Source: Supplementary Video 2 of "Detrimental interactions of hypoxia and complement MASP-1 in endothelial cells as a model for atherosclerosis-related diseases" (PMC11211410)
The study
The authors treat cultured human umbilical vein endothelial cells (HUVECs) with CoCl2, a chemical that mimics hypoxia, with recombinant MASP-1 (a protease of the complement lectin pathway), or with both, and test whether the two interact in their effects on endothelial cells.

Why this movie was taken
It is part of the capillary network assay. HUVECs were seeded on Matrigel-coated slides and left for 18 h to form tubes, then treated. Four labelled panels: Control (top left), MASP-1, 0.6 µM, a deliberately suboptimal dose (top right), CoCl2, 400 µM (bottom left), and CoCl2 + MASP-1 (bottom right). Greyscale images without a fluorescent marker, from a camera system inside the incubator; the methods give one image every 15 min. Red arrows were added by the authors to point at a few example junctions of the network. The authors counted branching points. No clock or scale bar is visible in the frames supplied; the total duration is not stated for the movie.

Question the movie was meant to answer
What happens to an established capillary network over time under each treatment, and does the combination differ from either agent alone?

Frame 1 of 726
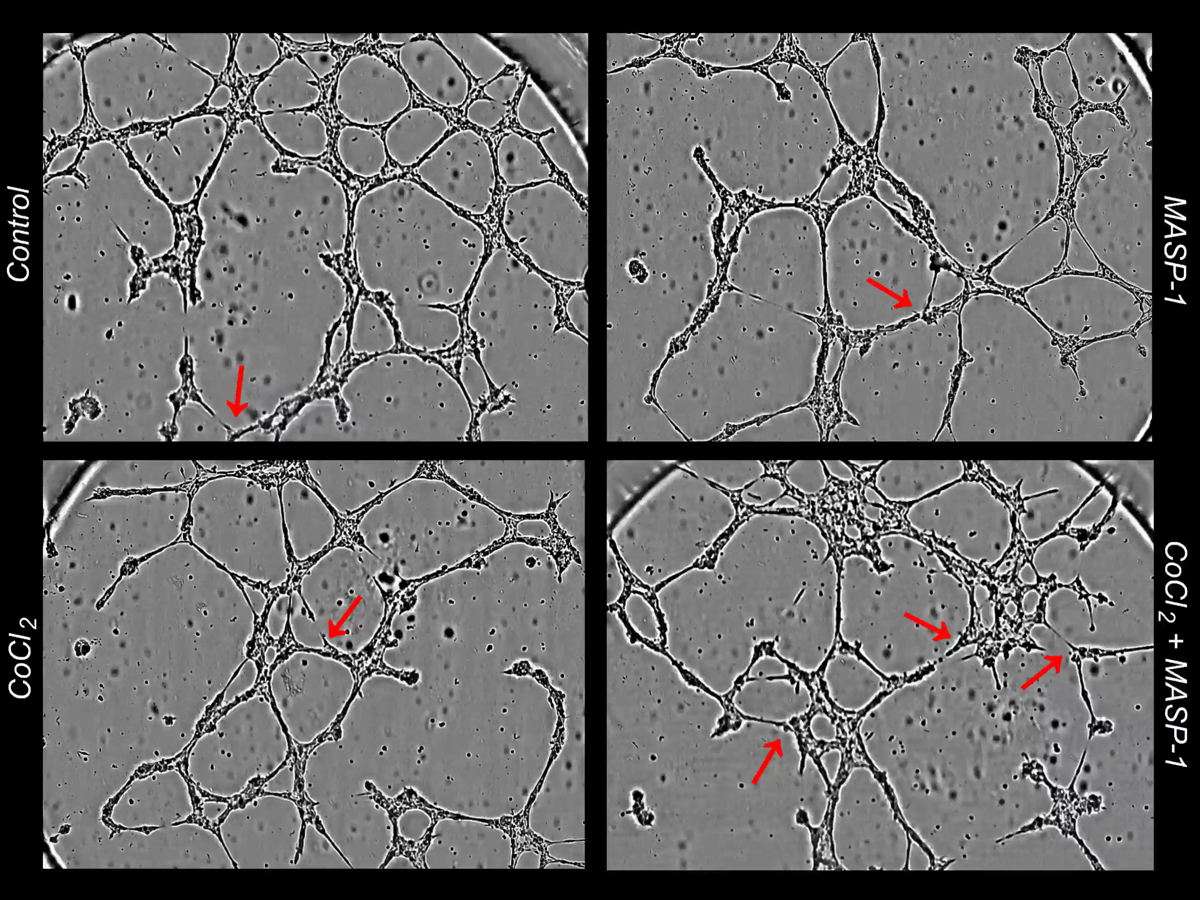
Endothelial cells on Matrigel, a laminin- and collagen IV-rich basement membrane gel, stop spreading as a sheet, pull on the gel and each other, and line up into cords. Integrins grip the matrix, VE-cadherin joins neighbours, and actomyosin tension keeps the cords taut; a branch point lasts only while these forces balance and its cells survive. Unlike a vessel fed by flow, such a network is transient, and in other studies it usually coarsens and collapses within a day or two.

The experiment loads this structure with two stresses. CoCl2 stabilises HIF-1α by blocking the prolyl hydroxylases that mark it for destruction, while MASP-1 is known to cleave endothelial protease-activated receptors, raising calcium and inflammatory signalling.

After the 18 h of assembly, all four networks are established: multicellular cords meet at thicker nodes and enclose cell-free meshes. Some links, such as the thin strand crossing a mesh in the MASP-1 well, are probably only one or two stretched cells and so likely to fail first. Blunt free ends and isolated clumps show that the networks are incomplete even in the control. The wells also differ at the start, with dense cell-rich nodes in the combination well, so each network is best judged against its own beginning.

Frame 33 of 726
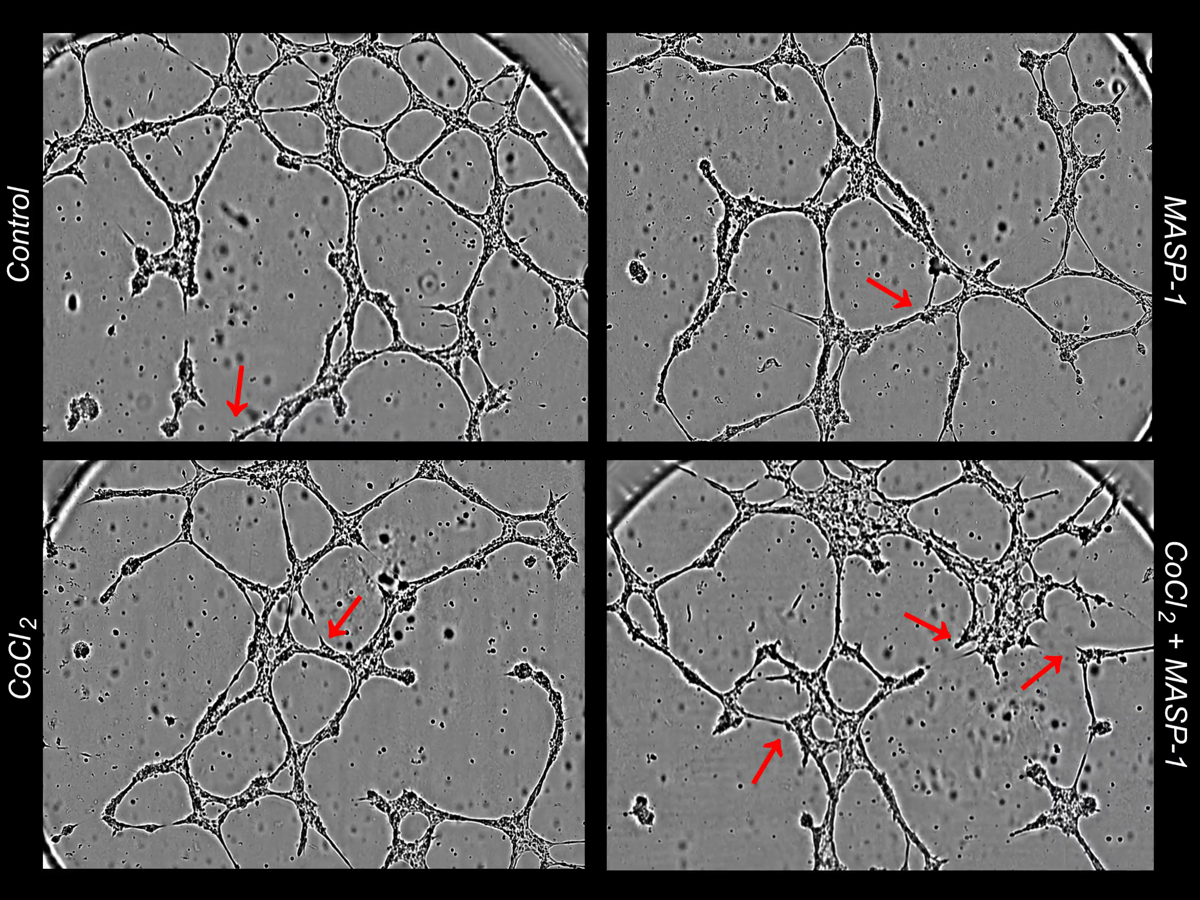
The networks are beginning to lose their weakest links, while the thick multicellular cords hold. Cords on Matrigel are under contractile tension, so a bridge one or two cells wide probably fails when an adhesion gives way, and its actomyosin pulls the freed end back. The MASP-1 well fits this: the thin strand named earlier has parted, leaving a short spike on the lower left node. A second slender strand, which tied the main junction to the right-hand column, has also parted and shortened into a stubby process. The arrowed junction there persists.

The combination well loses a similar number. The lower cluster's arm, which barely touched the dense right-hand node at the start, has drawn back to a blunt end, and the fine link from that node to its neighbour has gone. Its upper node also tightens, with several small meshes closing as cells draw together.

The control loses a thin link at its arrow too, so early pruning is not treatment-specific. CoCl2 alone keeps its main framework. With one field per well and so few breaks, nothing yet separates the two MASP-1 wells.

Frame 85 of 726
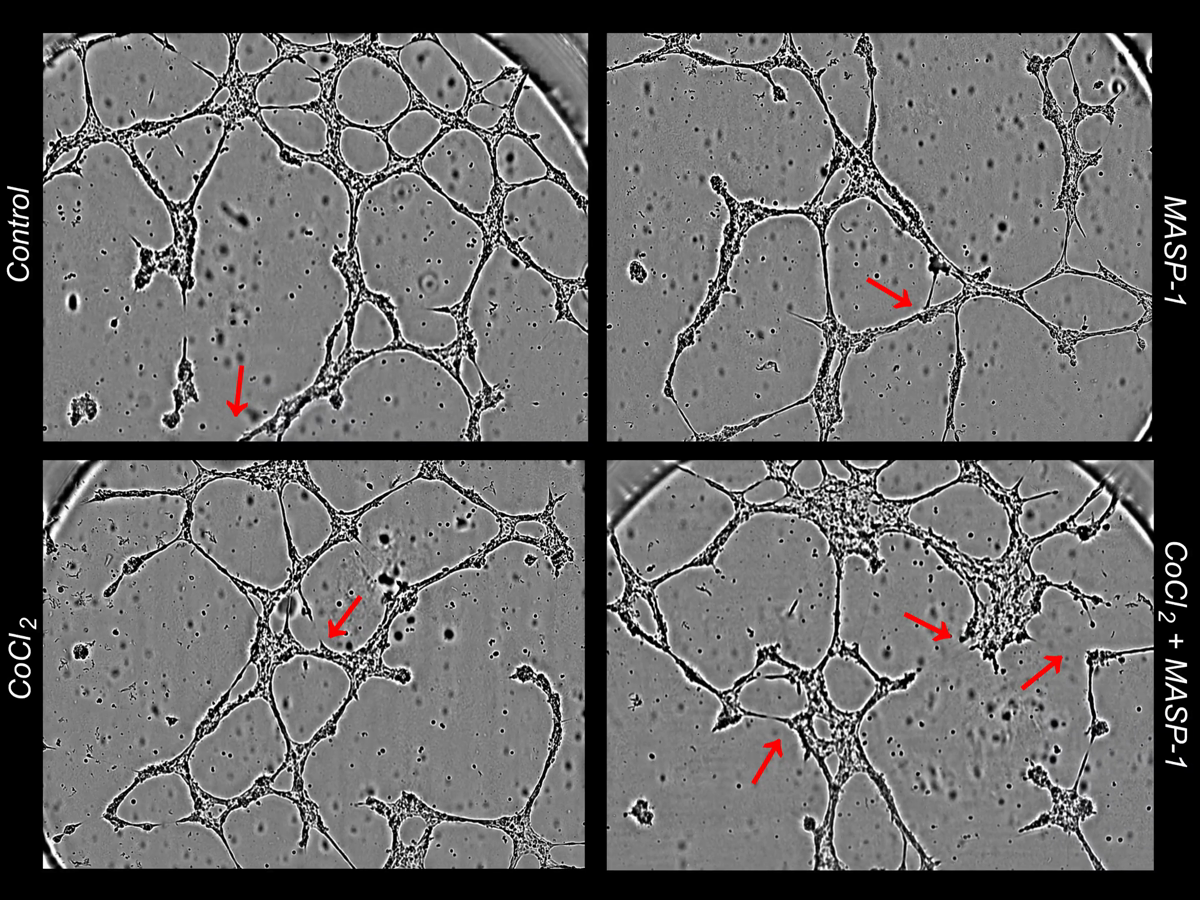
Pruning continues in the MASP-1 well while the networks elsewhere mainly tighten. With MASP-1 alone, two more slender links part: first the side strand that closed the uppermost mesh, then one of the two legs under the right-hand column. The second break leaves facing spikes and only one thin leg to carry the column's pull. The left cord's blunt end shortens and its slit-like gap closes, but the arrowed junction remains.

The combination well consolidates without a new break. Cells in the dense right-hand node crowd together and its internal meshes shrink or fill, while the facing corner of the severed cord draws back and the lower cluster's free arm shortens. The endothelial cells probably keep pulling through actomyosin and VE-cadherin junctions, so where nothing anchors the far side they are reeled into the nearest node. The arrowed bridge on the left still holds.

CoCl2 alone is not static. At its arrow, two facing processes come almost tip to tip and then part again, and a small mesh beside them fills. The control shows minor compaction. Nothing here shows widespread death: cells remain in cohesive cords, although contrast alone cannot exclude early injury.

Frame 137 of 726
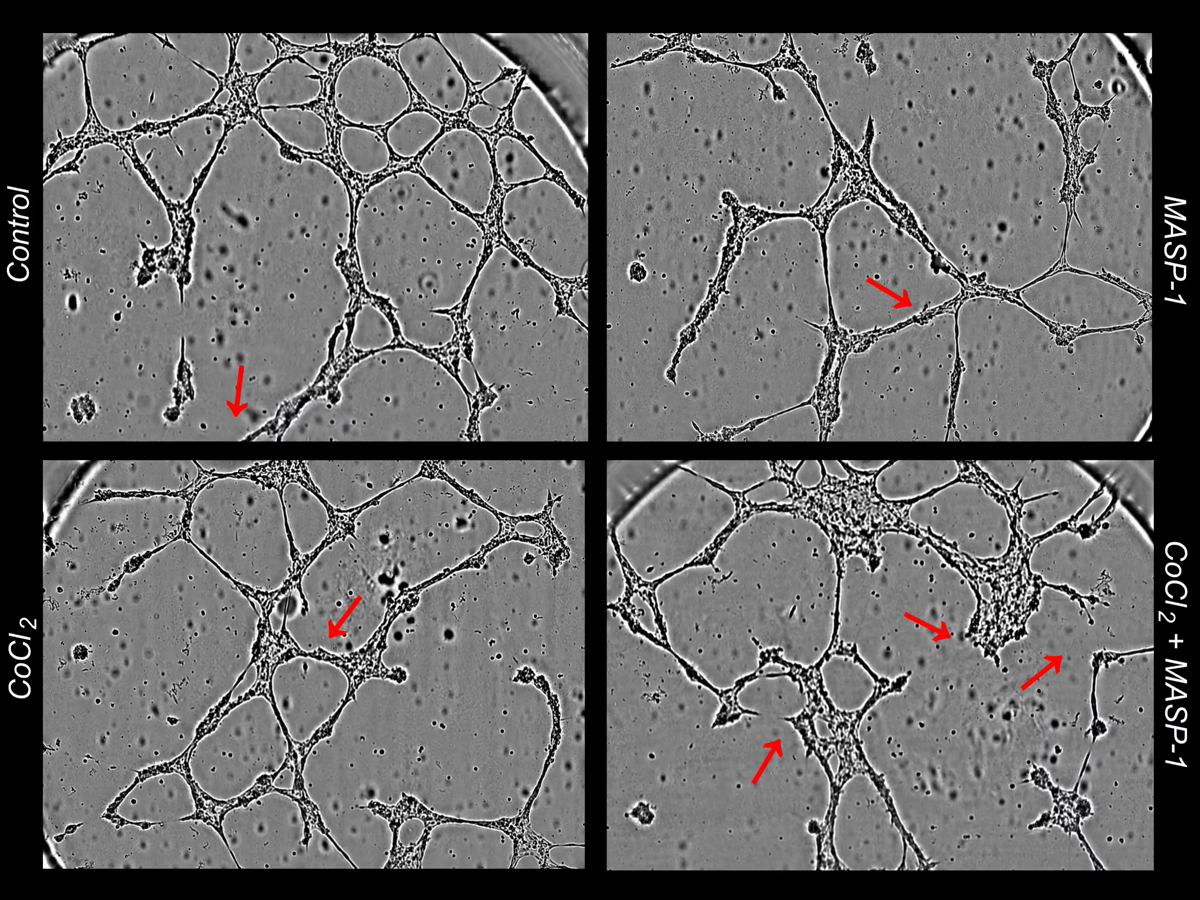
Pruning continues, now mainly in the two MASP-1 wells, and whole branch points are disappearing even though the cells that formed them remain. With MASP-1 alone, three more slender links fail. The left cord separates from the lower cord first and recoils into a blunt end. Later the strand above the central node parts into a short spike and a separate remnant. The thread at the arrow also vanishes, while the compact clump at its upper end stays on the neighbouring cord, so that branch point is lost.

In the combination well, the bridge at the left arrow breaks late, leaving two facing tips and opening its mesh. The curved cord above probably now carries that load. The right-hand node keeps compacting.

Control and CoCl2 alone keep their main frameworks. MASP-1 signalling could be raising contractility and loosening junctions: in confluent HUVECs, at a higher dose, it phosphorylates myosin light chain through Rho-kinase and disrupts VE-cadherin (PMC6509239). Nothing here reports either, however, and these thin links may simply have been fragile from the start. In this interval the combination does not lose more links than MASP-1 alone.

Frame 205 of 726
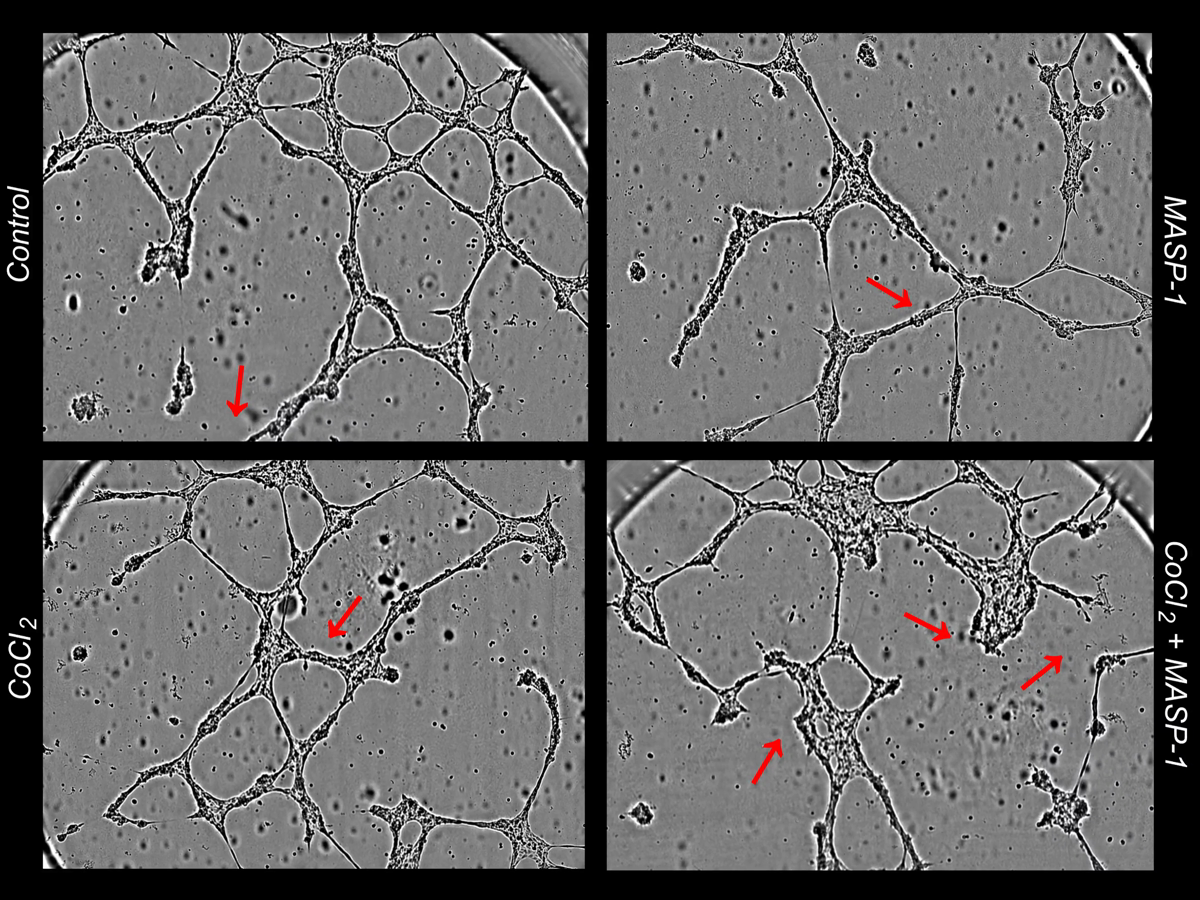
The networks now mainly tighten: broken ends are reeled in, but I see no further main link part. In the combination well, both stumps of the severed left bridge shorten and blunt, so that gap widens. The lower cluster's small internal gaps fill as its cells pack together, and the right-hand node narrows and rounds. Without a far anchor, cells are probably pulled inward by actomyosin acting through cell-cell junctions, which makes the earlier breaks harder to repair.

With MASP-1 alone, the free left cord and the spike above the central node shorten too. The vertical link between the left nodes, the strand beneath the arrowed junction and the lower-left cord all thin to threads as their cells gather toward the ends. These probably carry tension across fewer cells, so they are the likeliest next failures.

Free ends also retract in control and CoCl2 alone, so recoil itself is not treatment-specific. Their larger meshes persist, although the control's lower triangular mesh and the slit beside it keep narrowing.

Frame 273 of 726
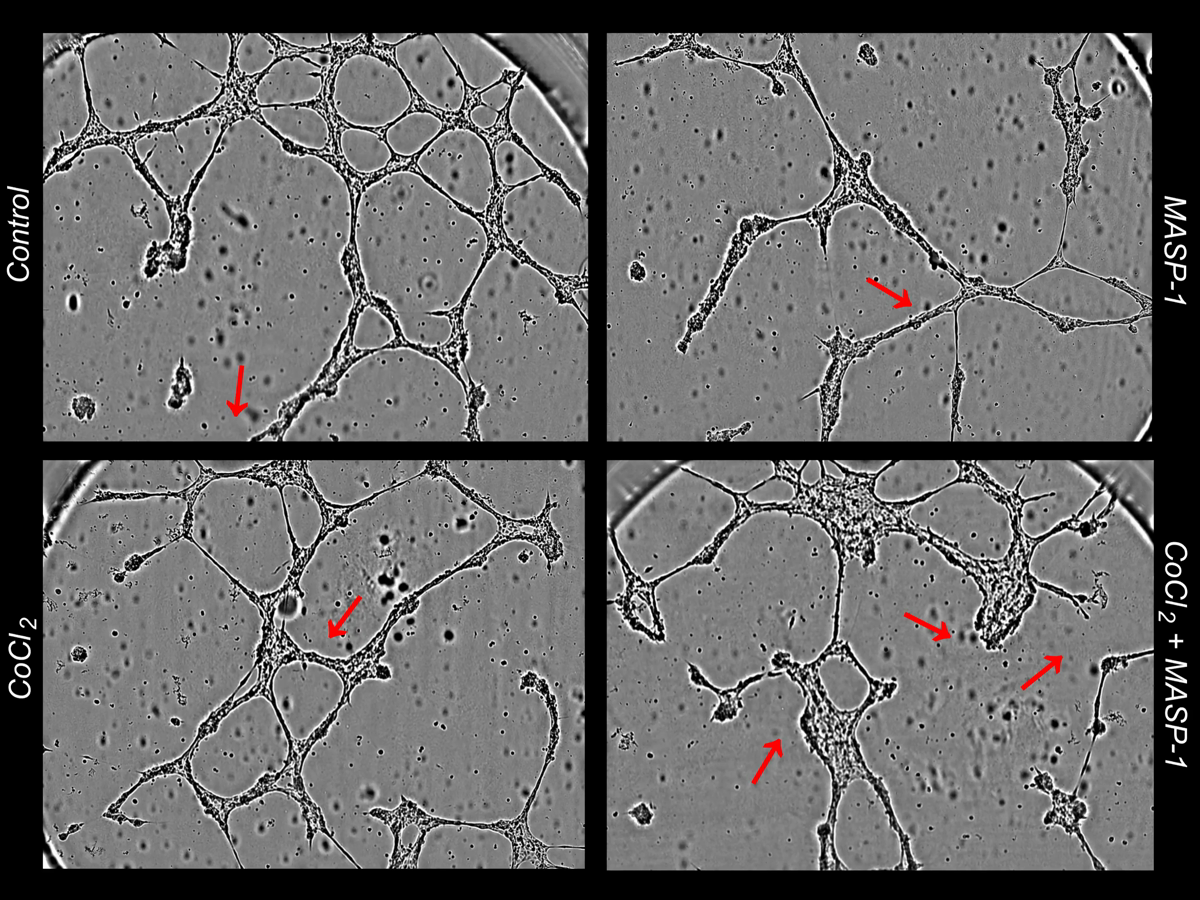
Tension has now broken several of the strands that had been thinning, so the networks are losing branch points again. With MASP-1 alone, two of the three predicted links fail. The lower-left cord parts early and abruptly, leaving an isolated clump of cells. Over about the same time the vertical link between the left nodes is drawn out into a barely visible filament, and its two cell-bearing ends shorten into facing spikes. This opens the mesh beside the arrow, although the thread beneath the arrowed junction still holds. The gradual loss fits cells moving toward the nodes until only a fine process joins them.

In the combination well, the curved cord left of the lower cluster thins slowly and is lost in the second half of the interval. Its upper end draws up into a narrow loop, while the other end stays on the cluster as a retracting arm. This fits the idea that the earlier break shifted load onto it. Within view, only the central vertical cord now ties the cluster to the upper network.

CoCl2 alone also loses a thin lower-left link, and small meshes fill there and in the control as neighbouring cords merge. Both main frameworks persist.

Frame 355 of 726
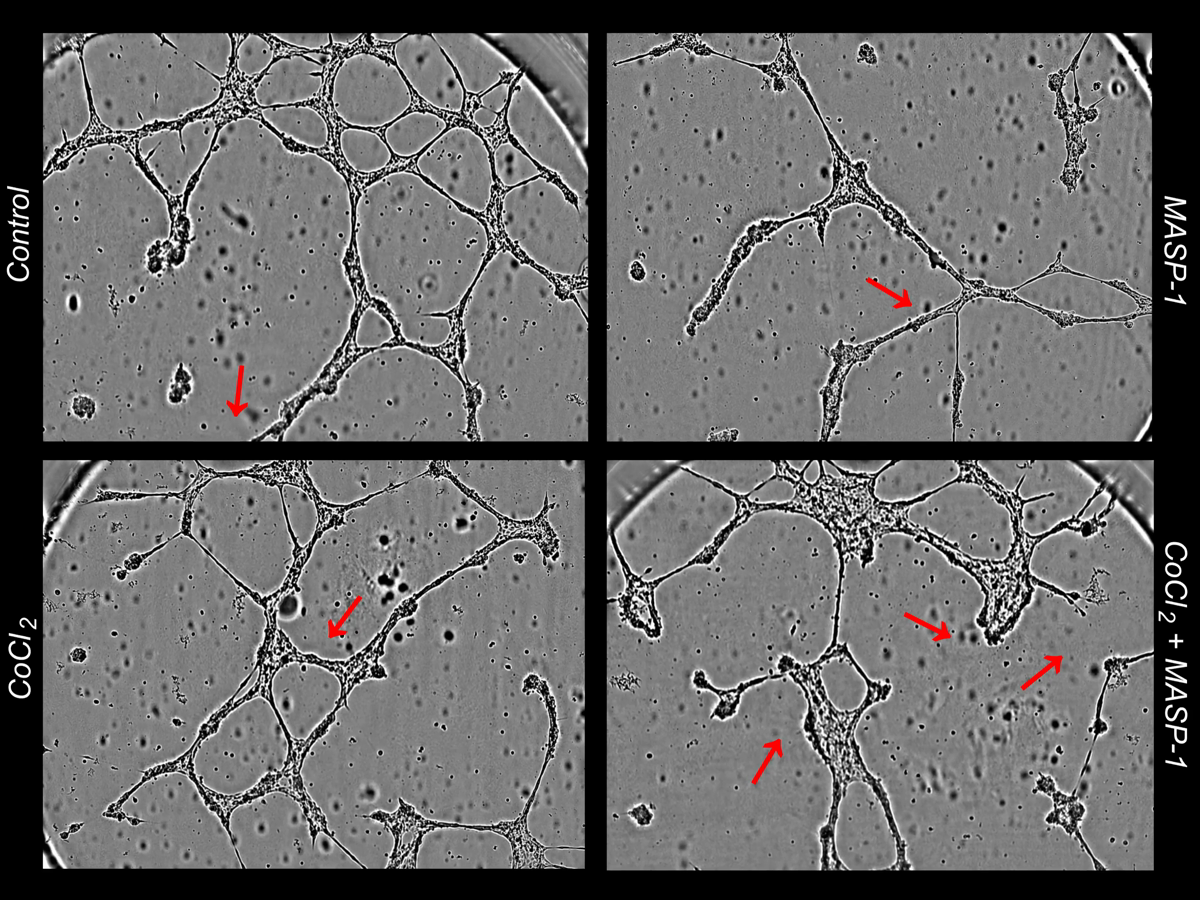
Pruning slows to two clear breaks, one with MASP-1 alone and one with CoCl2 alone, while the rest of the change is compaction. In the MASP-1 well, the link below the right-hand column, already a thread many frames ago, finally parts early in the interval. The gap opens between one recorded image and the next, which fits a thread still under tension; the stump left on the neighbouring mesh then shortens more slowly to a small spike. The mesh corner it had been holding settles slightly inward but stays closed, so losing an outward pull need not break the cords behind it. The thread beneath the arrowed junction also holds: thinness marks a link as vulnerable but does not set when it fails.

With CoCl2 alone, the thin vertical strand bounding the small mesh near the arrowed site parts early, and its stump is absorbed into the node below. The framework around it persists.

In the combination well, cells draw further into the right-hand node and the retracted left loop, and the cluster's free arm shortens. The central vertical cord still bears its load. The control breaks no main link, but a small mesh in its upper left node fills and its triangular mesh keeps shrinking.

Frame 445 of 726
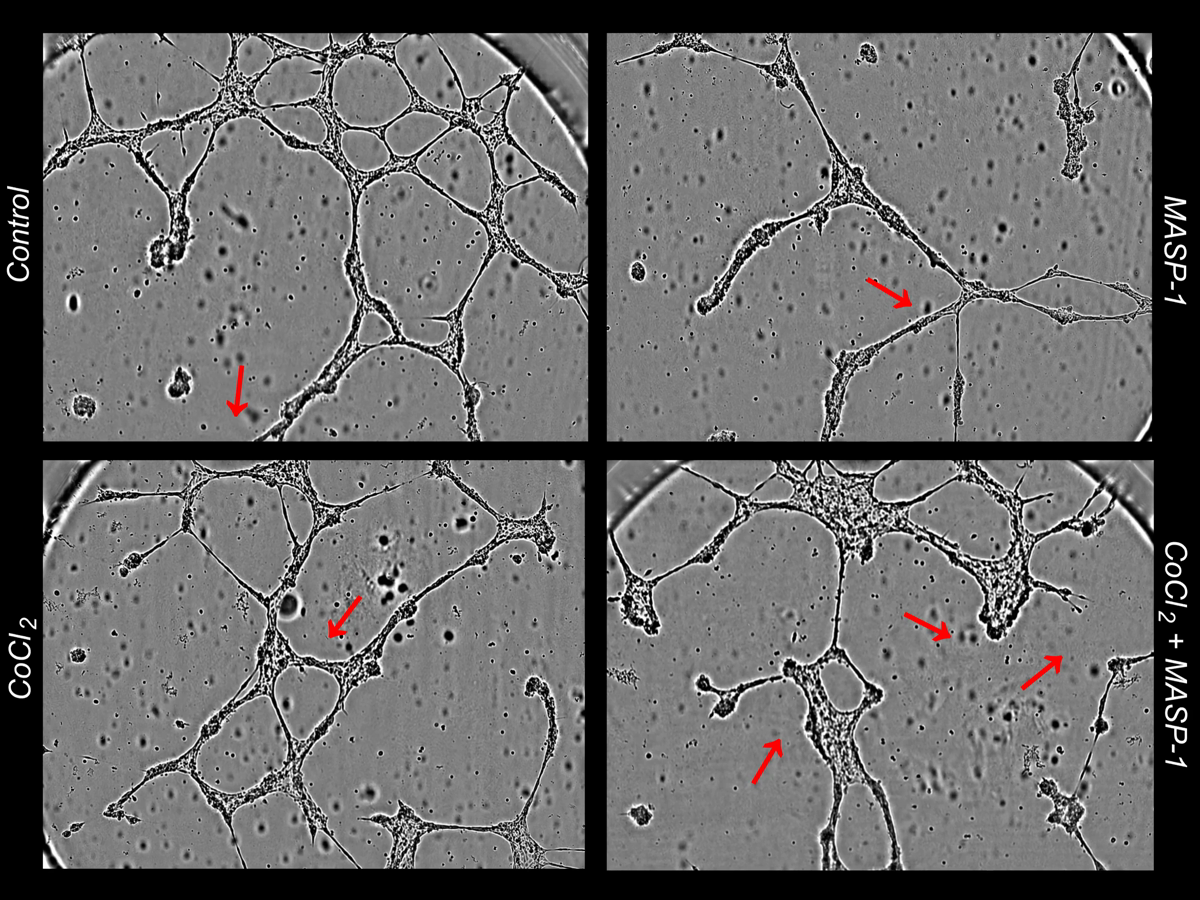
No further main link parts in this interval. The networks seem to have reached a slower phase, in which most surviving taut cords roughly balance one another and unanchored cells move most.

With MASP-1 alone, the left cord's free end keeps creeping back and rounds up, the spike on the central node shrinks, and the severed right-hand column shortens. This steady retraction, without the jump seen after a break, fits cells packing together through their junctions as actomyosin pulls, rather than elastic recoil. The mesh beside the arrowed junction flattens slightly but stays closed, and the thread beneath still holds.

In the combination well, the retracted left loop fills into a solid clump, the right-hand node's tip draws up, and the lower cluster's remaining mesh narrows. The cord carrying that cluster persists.

Control and CoCl2 alone keep remodelling at a similar slow pace. The control's triangular mesh loses about a fifth of its area, and in the CoCl2 well one end of the link closing the large upper right mesh thins to a thread. The slowdown in both MASP-1 wells probably means most of the weak links have already gone, though waning protease activity could also contribute.

